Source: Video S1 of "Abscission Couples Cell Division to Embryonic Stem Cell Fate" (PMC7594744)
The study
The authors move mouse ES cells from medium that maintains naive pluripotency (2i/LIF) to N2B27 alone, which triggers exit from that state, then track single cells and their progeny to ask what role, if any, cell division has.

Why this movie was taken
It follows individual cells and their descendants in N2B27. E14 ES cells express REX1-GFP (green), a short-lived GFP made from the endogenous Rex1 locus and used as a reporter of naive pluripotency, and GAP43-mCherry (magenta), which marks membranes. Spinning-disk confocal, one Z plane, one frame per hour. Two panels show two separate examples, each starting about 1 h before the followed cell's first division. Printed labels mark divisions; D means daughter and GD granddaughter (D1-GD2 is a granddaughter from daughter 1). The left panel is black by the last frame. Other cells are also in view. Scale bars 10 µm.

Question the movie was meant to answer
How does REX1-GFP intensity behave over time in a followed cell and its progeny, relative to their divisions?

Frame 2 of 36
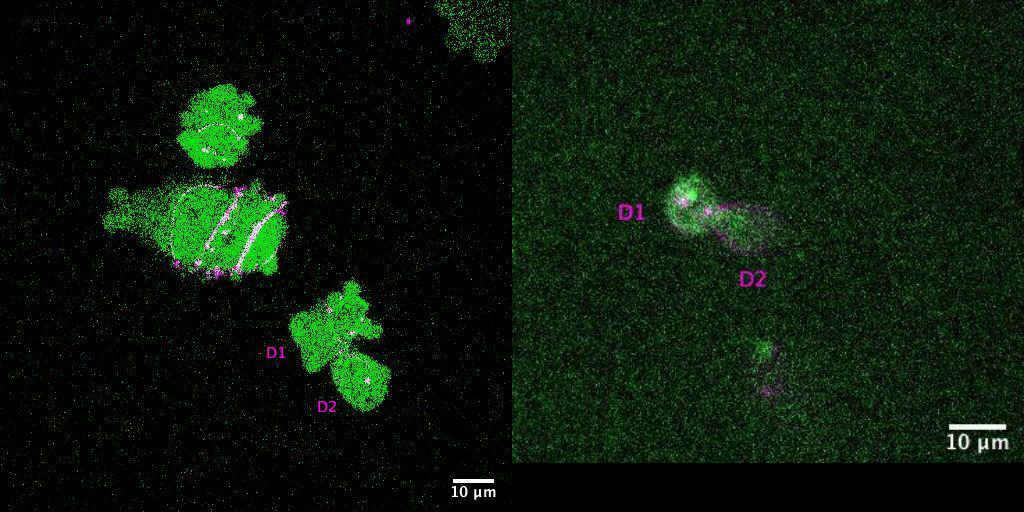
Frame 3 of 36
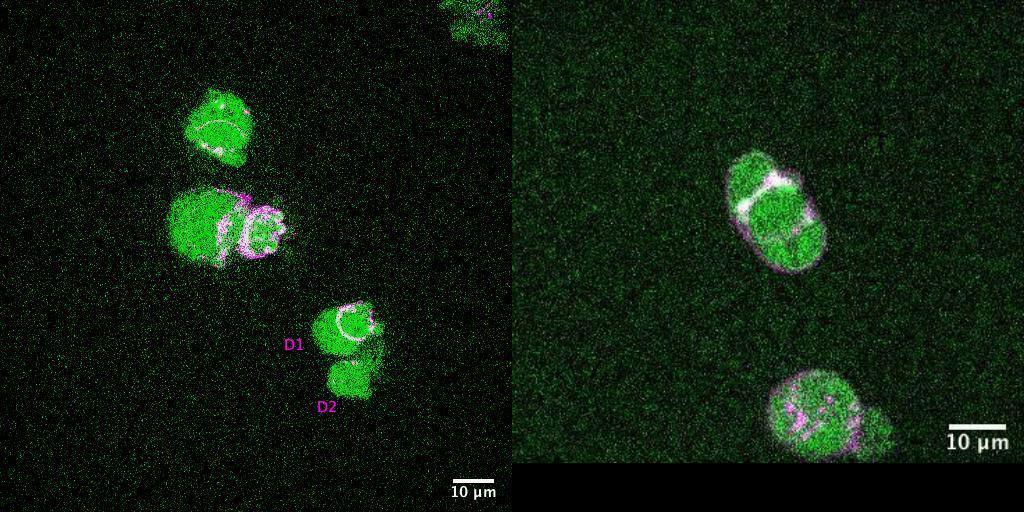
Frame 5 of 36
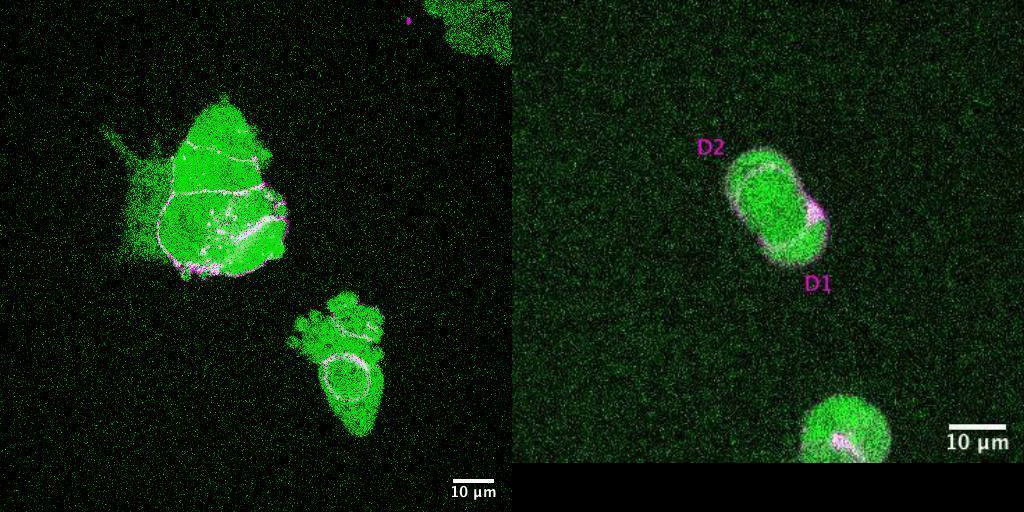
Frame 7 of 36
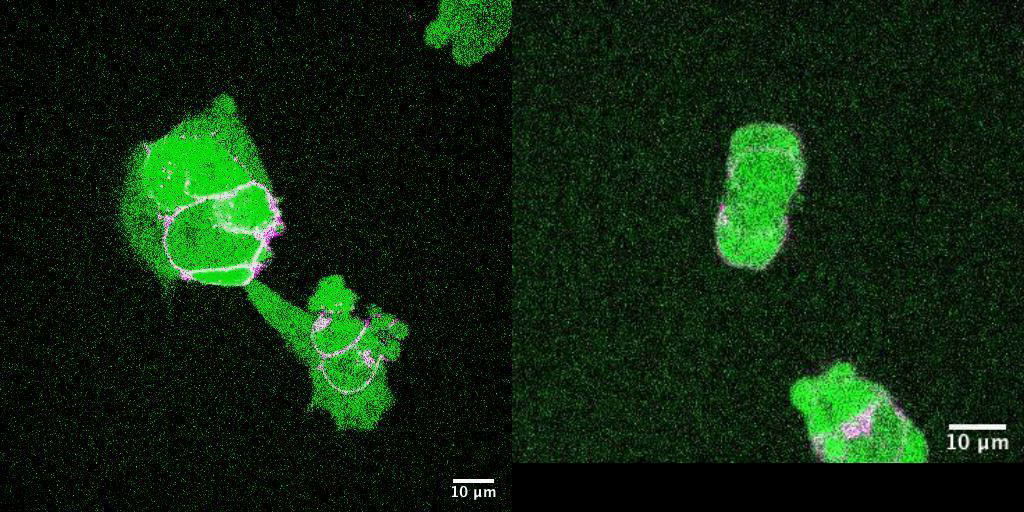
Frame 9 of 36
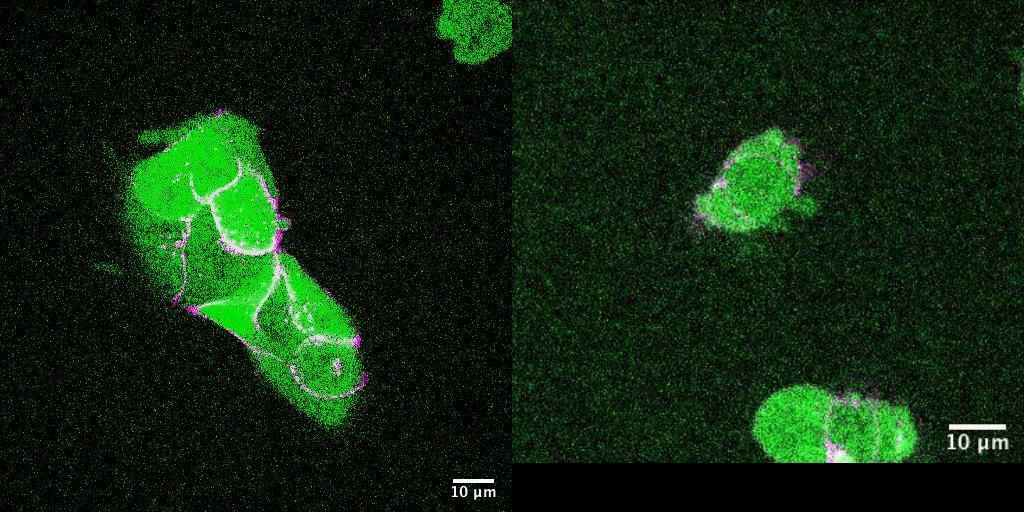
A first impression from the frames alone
First-generation sisters stay together for most of a cycle, while REX1-low D1 daughters part within hours. Seen: D1 and D2 remain in one compact group from the first division to at least frame 24. After D1 divides, its labelled daughters are near each other in frame 25 but lie on opposite sides of the group, several cell diameters apart, by frame 30. D2's daughters in frame 31 meet at a narrow neck with GAP43-mCherry signal, which could be a cytokinetic bridge. Inference: naive sisters may remain physically linked for long after mitosis, and cells that are losing REX1 may complete abscission or de-adhere faster. That would offer a post-mitotic coupling between division and exit which REX1 timing alone cannot show. Greater motility or weaker adhesion in later cells is an equally open explanation.

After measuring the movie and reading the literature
Sister cells drift apart as colony spreads
In one filmed family of mouse embryonic stem cells, one of two later pairs of sister cells ended up about 50 micrometres apart, but the other pair, just as dim in the pluripotency reporter at birth, stayed neighbours, so the movie does not show that losing the reporter or cutting the bridge between sisters made them part.

The test the claim most needs, bridge lifetime against REX1 level in the same sisters, cannot be run: the movie has no tubulin or midbody marker and one frame per hour. The test that can be run, REX1 level against parting, came out against it.

What is seen is one family. D1 and D2 lie 10 and 16 µm apart in frames 2 and 5, and their group stays in one piece to frame 22. Of two second-generation pairs, one parted. D1's daughters go from 14 µm apart in frame 25 to 52 µm in frame 30. D2's daughters meet at a narrow neck in frame 31 and are still about 18 µm apart in frame 36.

REX1 does not separate the two cases. D1's daughters read 73 and 82 soon after birth and D2's 60 and 68. At frame 31 only D1-GD1 is low (7); D1-GD2 reads 65. By frame 36 D2's daughters are dim (15 and 31) yet remain neighbours. One pair against one pair supports no rule.

Identity is a further limit. Three bodies are present in frame 3, and labels are missing in frames 6-16 and 26-29. In frame 28 the distance is anywhere from 13 to 47 µm depending on which cells are chosen.

The likeliest cause is ordinary spreading and shuffling. The clump enlarges between frames 18 and 20, before D1 divides; this holds at five of five thresholds, though it is not sustained at the highest, and an earlier jump at frames 9-10 and the single Z plane make the onset less clean. Blebbing then spreading is known for these cells on exit. In the paper's ablation example, sisters whose bridge was cut still touch about 7 h later, and two of two granddaughter pairs still touch at 19.5 h; that layer is crowded, so it shows only that a cut bridge need not separate cells. Conversely, D1 and D2 stay close for about 22 h, beyond the mean naive bridge lifetime of 8.2 h, so closeness does not show a bridge. That step is inference.

The proposed mechanism is correct in general and is the source paper's own headline, shown with tubulin imaging, CHMP4B, siRNA and ablation and visible in Video S4. I opened all seven main figures; none plots distance between sisters. What is left as new is an anecdote of two pairs. An incidental fault: left-panel frame 4 repeats frame 2.

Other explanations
1. Identity or focus error produces much of the effect (about 25%). For: third body in frame 3, missing labels, two candidates for D1-GD1, D2-GD labels changing sides, one Z plane; a different D1-GD2 in frame 28 cuts the distance to 13-19 µm; sisters differing ninefold in REX1-GFP in frame 31 (7 and 65) is unlike the usual similarity in Fig 3E-F, although some sister pairs there differ by about 10 h. Against: the authors' printed labels, probably made from the full Z-stack.
2. Faster abscission in exiting cells is the main cause of parting (about 15%). For: paper's data, 8.2 ± 3.8 h in naive cells and shorter later; D1's daughters 37-47 µm apart by frame 28. Against: only one D1 daughter is low, the equally dim D2 pair stays together, and D1-D2 proximity for about 22 h exceeds the mean naive bridge lifetime, so contact must do much of it (inference).
Separate point: the frame-31 neck is probably a real cytokinetic bridge (about 85%; frame 30 is labelled 'Division 2 D2'). It is 1 frame of 1 division and gives no lifetime.

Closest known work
Nearest: PMC7594744 (source, opened). Same idea, slow abscission in naive sisters and faster in exiting cells, shown with tubulin, CRIK, CHMP4B, siRNA and ablation. Left as new: only the distances between sisters in one family, which do not support a rule.
PMC7875115 (opened): ES cells bleb then spread on exit; no sister tracking in the passages read.
PMC5833898 (opened): after division some mouse ES cells stay attached and others separate fully; different substrate and reporter, no abscission in the passages read.
PMC4864893 (opened): Jun-driven adhesion programme during exit; no sister data in the passages read.
PMC9603694 (search hit only, not opened): review of abscission in stem cells.

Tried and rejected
REX1-GFP with 200 shifted boxes per cell: rejects 'both D1 daughters low' at parting and rejects 'dimmer at birth'. Clump area and solidity at five thresholds: growth from frame 18 to 20 holds at 5 of 5 but is not sustained at the highest; an earlier jump at frames 9-10 weakens the onset; masks unreliable after frame 31. Alternative identities in frame 28: distance 13-47 µm by choice. GAP43 focus and line profile as a bridge test: finds the neck, not specific. Automatic reading of left-panel labels found none, so positions are by eye. My earlier 'one contiguous chain to 19.5 h' for Video S6 is narrowed: each sister pair still touches, but the two lineages are barely or not in contact by 18.5-19.5 h. Duplicate test: left frames 2 and 4.

